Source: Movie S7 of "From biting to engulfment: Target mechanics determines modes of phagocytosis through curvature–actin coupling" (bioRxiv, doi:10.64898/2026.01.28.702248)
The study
The authors combine computer simulations of two interacting deformable vesicles with live imaging of phagocytes and their targets, to ask how the mechanical properties of a target affect the way a phagocyte handles it.

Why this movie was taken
It is one of several example movies of cultured mouse macrophages (J774A.1) with human lymphoma cells (Raji B cells) as a physiological target. The medium contains anti-CD20 (rituximab), which opsonizes the lymphoma cells, and anti-CD47. The stiffness of the individual target cells was not measured. Green (pseudo-colour) is Lifeact-mScarlet3, which labels actin filaments in the macrophages. Magenta (pseudo-colour) is the lymphoma cells, stained before the experiment with the viability dye Calcein AM. Single panel, time-lapse spinning disk confocal, 40x objective, 37°C, one image every 20 s; the printed clock (hours:minutes:seconds) runs from 00:00:00 to 00:06:00. Scale bar 10 µm. Whether frames are single planes or projections is not stated.

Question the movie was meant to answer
How does the macrophage interact with the lymphoma cell it touches, and what happens to the actin and to the target over time?

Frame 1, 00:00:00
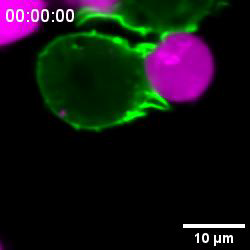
The macrophage has already gripped an antibody-coated lymphoma cell and is building a phagocytic cup against it. Rituximab binds CD20 on the Raji cell and presents its Fc tails to the macrophage's Fcγ receptors. In other work, this triggers kinase signalling and Arp2/3-driven actin assembly, which pushes membrane along the target. Anti-CD47 presumably blocks the inhibitory CD47–SIRPα signal; in related work anti-CD47 also engages Fcγ receptors itself, so it may add to the coating (PMC12716991). The target is a calcein-retaining, probably living cell about 11 µm across, not much smaller than its eater, so the macrophage might engulf it whole, stall, or pinch off pieces (trogocytosis). The movie can show which happens, though not how stiff this target is.

At this moment the macrophage's actin is concentrated at the two edges of the contact, with pointed, folded protrusions reaching along the target's flank, while the cup base between them is only weakly labelled. This suggests that assembly is focused at the advancing rim. The cup covers only the near side of the lymphoma cell, which stays nearly round and retains calcein, so its membrane is probably intact. A second macrophage also touches this target with actin-rich edges, so the two may compete for it. A small calcein-positive spot at the first macrophage's far edge could be material from an earlier bite, but its origin is unseen.

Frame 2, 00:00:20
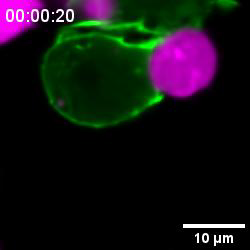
The macrophage is reorganizing its grip rather than advancing the cup. The folded protrusions on the free flank, away from the second macrophage, have been replaced within 20 s by one compact actin wedge at the contact edge, and its tip reaches no farther around the target than they did. Arp2/3-built ruffles can turn over this fast, so those that failed to hold the antibody-coated surface probably collapsed or merged, though a shift in focal plane could also hide some. On the opposite flank, actin has consolidated into a tapered edge lying along the target, so the grip is now anchored at two points with a weakly labelled base between them.

The second macrophage's cortex has drawn close to the first's, while its actin at the target has dimmed, so its hold may be weakening. The lymphoma cell stays round and calcein-filled, with no constriction or bite. The small calcein spot now lies just inside the first macrophage's cortex, favouring internalized material.

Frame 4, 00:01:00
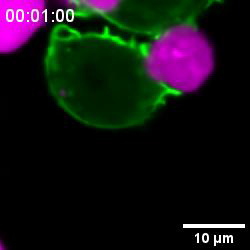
The macrophage is now pushing its cup forward on the free flank while losing ground on the flank facing its neighbour. The compact actin wedge first thickened and slid under the lymphoma cell, then thinned into a pointed lip lying about 3 µm farther around it, a pace consistent with Arp2/3-driven extension along fresh Fc ligand. On the opposite flank, the long tapered edge has shortened to a stub with small spikes behind it, so advance is one-sided and engulfment has not clearly progressed overall.

The lymphoma cell now looks slightly angular, with its gripped end narrowed between the two actin edges. This may be deformation by the cup, but no neck or fragment is visible. The macrophages' cortices have separated, yet the second still touches the target, so its hold persists. Away from the contact, the first macrophage has raised a looped ruffle, possibly a macropinocytic fold. The calcein spot stays inside its cortex, further supporting internalized material.

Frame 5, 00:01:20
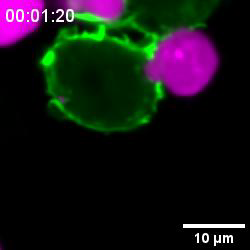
The macrophage has stopped spreading around the lymphoma cell and now holds it between two gathered actin edges, probably squeezing it. The lip that had advanced along the free flank has pulled back about 3 µm into a short, thick actin bar, while actin on the opposite flank has thickened into a clump. Between them the lymphoma cell bulges into the cup as a calcein-filled lobe. Its base is about 4-5 µm wide, a shoulder not yet narrower than the lobe itself. The earlier forward push was therefore transient, and the narrowed end at 00:01:00 was probably the start of this deformation.

The two actin edges may be a section through a constricting ring, tightened by Arp2/3-driven assembly, myosin II or both, as reported for macrophages squeezing soft antibody-coated particles (PMC8585483). The target could instead be blebbing into the cup, since the shape alone does not show which cell supplies the force. A bite (trogocytosis) now looks more likely than whole engulfment, but the lobe is broadly attached.

The neighbour's cortex again meets the actin clump. Elsewhere the macrophage's looped ruffle has collapsed and dense actin patches have formed, so remodelling extends beyond the cup.

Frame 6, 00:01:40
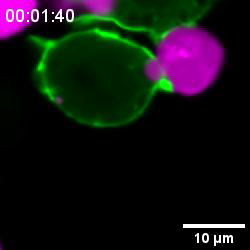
The macrophage has drawn the lobe into its own outline and gathered actin on one side of its base, but the way between lobe and lymphoma body is still open. The bar on the free flank has condensed into a dense wedge pushed into the cleft, and only a faint actin-labelled band runs from it between the body and the lobe. Calcein continues from body to lobe without a dip, through a waist about 4 µm wide, so the two are still one cell. The lobe has rounded into a bead about 3-4 µm across. The one-sided wedge favours an active bite over passive target blebbing, though blebbing is not excluded; Arp2/3-driven assembly could be wedging the neck, with myosin II possibly tightening it.

The body remains round and calcein-filled, so no gross leakage has followed. The clump on the opposite flank has thinned to a narrow edge as the neighbour's cortex separated, so the grip is lopsided; the neighbour keeps its own contact with the target.

Elsewhere the macrophage's ruffles and patches have largely dispersed into a smoother cortex, but a new spike about 3 µm long extends toward another lymphoma cell, perhaps probing it.

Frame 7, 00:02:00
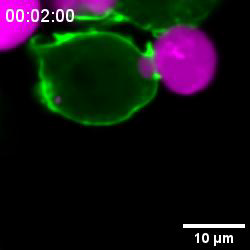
The macrophage is narrowing the neck of its bite, now to about 2.7 µm, thinner than the lobe for the first time, while its actin switches from one side of the neck to the other. The dense wedge on the free flank has shrunk to a small patch at the cleft, while a pointed clump has formed on the flank facing the neighbour. The lopsided grip was therefore temporary. Local assembly and disassembly fit better than a steadily closing ring.

Calcein still runs unbroken from the lymphoma body into the lobe beneath a faint actin-labelled band, so there has been no scission. The lobe has shifted about 1 µm toward the macrophage and the body by about 0.7 µm the same way, at unchanged spacing, as expected of joined parts. The macrophage may be pulling, though some shared cell drift could contribute. The body is round and calcein-filled.

Elsewhere, the probing spike has become a curved fold with a dense actin shoulder, reaching the edge of another lymphoma cell that has moved closer, possibly a new contact. The older calcein spot now lies clear of the thickened cortex, strengthening the case for internalization.

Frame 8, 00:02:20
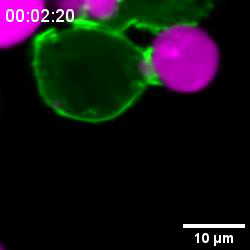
The macrophage has reinforced its grip across the whole contact, but it has not yet cut the lobe off. Actin that had been a faint band at the neck is now a broad, brighter bridge joining the clump on the neighbour's side to a renewed pointed edge on the free flank. Assembly on both sides at once departs from the earlier switch between flanks and fits a cup tightening around the neck, probably through Arp2/3-driven growth.

The lobe is smaller and dimmer, yet calcein still falls smoothly from the body into it with no gap. Actin signal overlaps this calcein, so the bridge may lie over or under a neck that remains open at about 2.7 µm. The dimming may mean that the lobe has shifted out of plane or partly drained back. The lymphoma body has become rounder and keeps its calcein, consistent with relaxed pulling and an intact membrane.

The macrophage's free flank has drawn inward, leaving the contact on a narrower, tapered base, with a small actin-lined loop beside it, perhaps a folding or internalizing membrane. Its far actin patch has dispersed and its cortex again meets the neighbour's. The older calcein spot is fainter and back near the cortex, weakening my inference from its apparent inward move.

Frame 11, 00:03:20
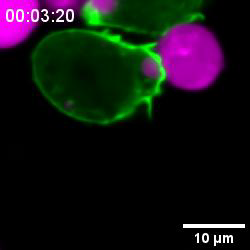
The macrophage has probably reached the moment of scission. Its actin first built two dense plugs, growing together on both sides of the neck, while calcein still ran from the lymphoma body into the lobe through a neck about 3 µm wide. The plugs enlarged and moved the contact forward, then within about 20 s were replaced by a thin, continuous actin-rich front. That front now lies between the body and a rounded, calcein-filled bead about 3 µm across inside the macrophage's outline, and for the first time calcein dips between the two.

This fits Arp2/3-driven assembly narrowing the neck, perhaps with myosin II, before membrane scission and actin dispersal. It supports trogocytosis, although the dip is only partial and a thin or out-of-plane tether could remain. The lymphoma body keeps its roundness and calcein, so no gross leak has opened. At 00:03:00, before the gap appeared, it briefly raised a bleb about 1 µm across on the side away from the grip, perhaps from pressure as it was squeezed; the bleb had gone by 00:03:20.

The macrophage has stretched toward its target and raised a spike about 3 µm long on its free flank. The older calcein spot again sits clear of the cortex, favouring earlier uptake. The neighbour still holds the target.

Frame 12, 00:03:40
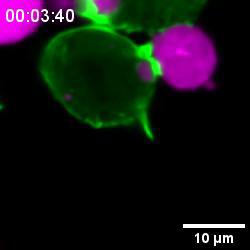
The macrophage has not let go after its probable bite: it is rebuilding actin where it still holds the lymphoma cell. The thin front has condensed into two joined dense clumps, one on the neighbour's flank and one wedged between bead and body, while the free flank has become smooth and weakly labelled. Actin dispersal at 00:03:20 therefore did not mark the end of the event. Continued Fc-receptor signalling could be driving this, either sealing the cup or restarting the grip.

Calcein now falls almost to background across the wedge, supporting separation, but bead and body have both shifted about 1 µm toward the macrophage, whose stretched shape is rounding up. Contraction is probably pulling the target, through adhesion or a hidden tether.

The lymphoma cell stays calcein-filled but has a second bleb, about 1-1.5 µm across, opposite the grip and at a different site from the one at 00:03:00. Raised internal pressure or local cortical weakness could cause it, but because blebbing began before the gap appeared, it need not be a response to scission. The macrophage's free spike has lengthened to about 5 µm, touching no visible target. The neighbour's spike along the target has withdrawn, and its actin-rich edge now presses on the first macrophage's cortex.

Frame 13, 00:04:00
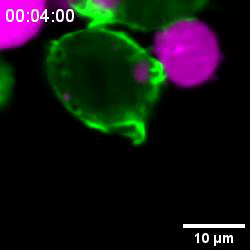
The macrophage now appears to have separated its bite from the lymphoma cell. The calcein-filled bead has moved about 0.6 µm deeper while the lymphoma body has shifted about 0.8 µm away, so their centres have parted from about 6.7 to 8.0 µm, and no calcein crosses the widened gap. Until now they had kept nearly the same spacing, which suggested a hidden tether; parting makes scission more likely, although a thin, stretching, out-of-plane tether cannot be excluded.

Actin has cleared from the neighbour-side flank of the contact, opening a gap there. What remains is a dense hooked cap against the lymphoma cell, with prongs pointing toward the bead. This cap could be a leftover of the closed cup or a fresh Fc-receptor grip. It may also push the target away, while the neighbour may be pulling.

The lymphoma cell is round and calcein-filled, and its bleb has largely retracted, fitting an intact cell with a recovering cortex. Elsewhere, the macrophage's spike has folded into a looped ruffle, and small actin-edged, calcein-free vacuoles have appeared near its far cortex, possibly macropinosomes.

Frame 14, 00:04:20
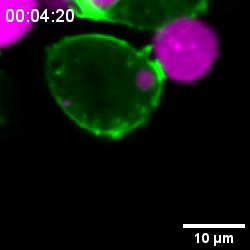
The macrophage now carries its bite as internal cargo, strengthening the case for scission. The calcein-filled bead has moved just over 1 µm, in the same direction and by nearly as much as the older calcein spot and the macrophage's neighbour-side edge, while the lymphoma body has shifted about 0.6 µm the other way. The two slide past each other and do not part further: their centres stay about 8 µm apart while the bead swings around the target by some 14°. The bead therefore follows its eater and not its source, though a slack or pivoting tether out of plane remains possible. The bead is round, about 3 µm across, and has no obvious actin coat, as expected of a sealed phagosome.

The cap's prongs toward the bead have gone, leaving a dense actin wedge along the cortex against the lymphoma cell. A new short spike touches the target on the neighbour's side, with a gap between the two. Actin may thus be shifting from closing the cup to renewing the Fc-receptor grip.

The looped ruffle has collapsed into cortical patches and the macrophage has rounded up, separating from its neighbour. The lymphoma cell stays round and calcein-filled.

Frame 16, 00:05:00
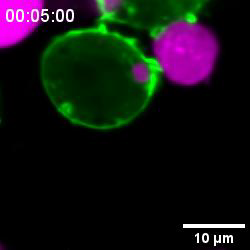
The macrophage keeps its bite as cargo while it releases and then rebuilds its grip on the lymphoma cell. By 00:04:40 the dense wedge and the neighbour-side spike had given way to a thin cortex. By 00:05:00 actin had reassembled into a thick band about 6 µm long between bead and target, touching the target only through a short, pointed tip. This fits renewed Fcγ-receptor signalling and Arp2/3-driven assembly where ligand remains, though no second lobe has formed.

The bead has moved about 1 µm with the macrophage's outline while the lymphoma body shifted slightly the other way, at a nearly steady spacing of about 8 µm and with no calcein between them. It still follows the macrophage, as free cargo would. It keeps its size and has become somewhat brighter, probably by moving into the optical plane, so the cargo shows no obvious breakdown or leak.

The neighbour now has dense actin at both edges of its own contact, perhaps beginning a cup. At 00:04:40 the first macrophage briefly raised a rounded, actin-rimmed bulge facing another lymphoma cell; it had gone by 00:05:00. Near its far cortex, a round actin-rich structure lies where the older calcein spot was, but that spot is no longer visible, so its fate is uncertain. The lymphoma cell stays round and calcein-filled.

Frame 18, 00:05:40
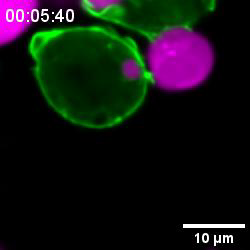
The macrophage has reduced its renewed grip to one small foothold, while its cortex blebs on the far side. By 00:05:20 the thick actin band had dispersed to a peg about 2 µm long. The peg has since shortened, with a thin tip lying on the lymphoma cell. The second grip has thus weakened without drawing out a new lobe so far, perhaps because too little actin accumulated there.

Facing another lymphoma cell, a weakly labelled bulge, the second in this region after 00:04:40, rose outside the actin cortex, then gained a bright actin rim within 20 s. This sequence fits a pressure-driven bleb rebuilding its cortex, although a ruffle entering focus is possible; it does not clearly touch that cell.

The bead moved about 1.5 µm with the macrophage's contact-side edge, still round and calcein-filled, as expected of sealed cargo. The intact lymphoma cell largely followed at unchanged spacing, perhaps pulled by the peg. The neighbour's contact actin has dimmed, weakening my suggestion of a new cup, and the round actin structure near the far cortex has dispersed.

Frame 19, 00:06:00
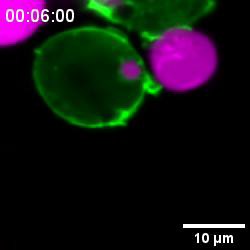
The macrophage ends the movie with its bite retained and its target still alive-looking, held only by a local grip. The peg has grown within 20 s into a looped, actin-rich protrusion about 2.5 µm long that touches the lymphoma cell's free flank, although it draws out no second lobe. The bead stays just inside the cortex, about 3 µm across and calcein-filled, while the lymphoma body has shifted about 0.5 µm away, again supporting scission. A faint Lifeact halo around the bead could be new phagosomal actin or blurred cortex.

The far-side bulge has retracted to a small spot, as expected of a bleb pulled back by its rebuilt cortex, probably through myosin II. Actin has meanwhile assembled into a pointed ruffle on the free flank. The neighbour has regained an actin clump at its contact.

Overall, the sequence best fits trogocytosis rather than whole engulfment; without a stiffness measurement, it cannot show why.

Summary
The macrophage grips a rituximab-coated lymphoma cell, presumably through Fcγ receptors, and takes a bite instead of engulfing it. At 00:00:00 its actin was concentrated at the cup edges. A lip advanced about 3 µm along the target by 00:01:00, then pulled back. By 00:01:20 two thick actin edges flanked a calcein-filled lobe with a base about 4-5 µm wide. The neck narrowed to about 2.7 µm at 00:02:00, while actin switched flanks, and stayed open at about 3 µm as dense plugs grew on both sides up to 00:03:00. Calcein ran into the lobe throughout. At 00:03:20 a thin actin front and the first dip in calcein separated the body from a bead about 3 µm across, and by 00:03:40 the gap was nearly complete. Bead and body parted from about 6.7 to 8.0 µm at 00:04:00, and the bead then moved with the macrophage, making scission likely. The macrophage repeatedly rebuilt and lost its grip, ending with a looped protrusion at 00:06:00 and no second lobe. The lymphoma cell stayed nearly round and calcein-filled. Arp2/3-driven assembly, perhaps with myosin II, probably powered the cutting; neither was labelled.

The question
The movie answers this partly: what happened is fairly clear, the mechanism is not. The macrophage nibbles its target (trogocytosis) and does not engulf it whole within six minutes. Actin gathers at the contact edges (00:00:00), thickens beside the lobe (00:01:20), lies between bead and body (00:03:20), and later keeps re-forming at the contact (00:05:00, 00:06:00). The target is pinched, loses a small piece and remains intact. The vanishing calcein link (00:03:20–00:03:40) and the parting at 00:04:00 best support scission, though a hidden tether cannot be excluded. Other work links low target cortical tension to trogocytosis (PMC12716991), but with no stiffness measurement this movie cannot show that mechanics chose biting over engulfment. In a companion movie, a macrophage needed about 13-14 minutes to enclose a lymphoma cell, so the end at six minutes leaves later engulfment open.

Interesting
1. The neck was not cut by steady closure. Actin switched from the free flank to the neighbour's flank between 00:01:40 and 00:02:00, then built up on both flanks until 00:03:00, and the gap opened only as the plugs gave way to a thin front. Local bursts followed by a late, quick scission could explain this. Confidence is low to moderate, because a moving optical plane could mimic it. Fast volumetric imaging of actin and myosin II, with Arp2/3 or myosin inhibition, would test it.

2. The bite is large and carries cytoplasm. The bead holds calcein and amounts to roughly 2-3% of the target's volume, estimated from the diameters, whereas rituximab-coated Ramos cells lost antibody to macrophages mostly in submicron puncta (PMC3022012). The lymphoma cell nevertheless kept its calcein, so any membrane opening was small or quickly sealed. Its blebs at 00:03:00 and 00:03:40 are weak evidence of injury: the first preceded the calcein gap, and a lymphoma cell in a companion movie also raised protrusions while being engulfed. A membrane-impermeant dye, calcium reporter and target-actin label over many bites would test for leakage and repair.

3. The macrophage rebuilt its grip without drawing out another lobe. Local loss of CD20–rituximab through the bite, or a limited membrane or actin supply, could be responsible. Confidence is low from one six-minute event. Labelled rituximab and longer imaging could show whether antibody depletion precedes failed grips.

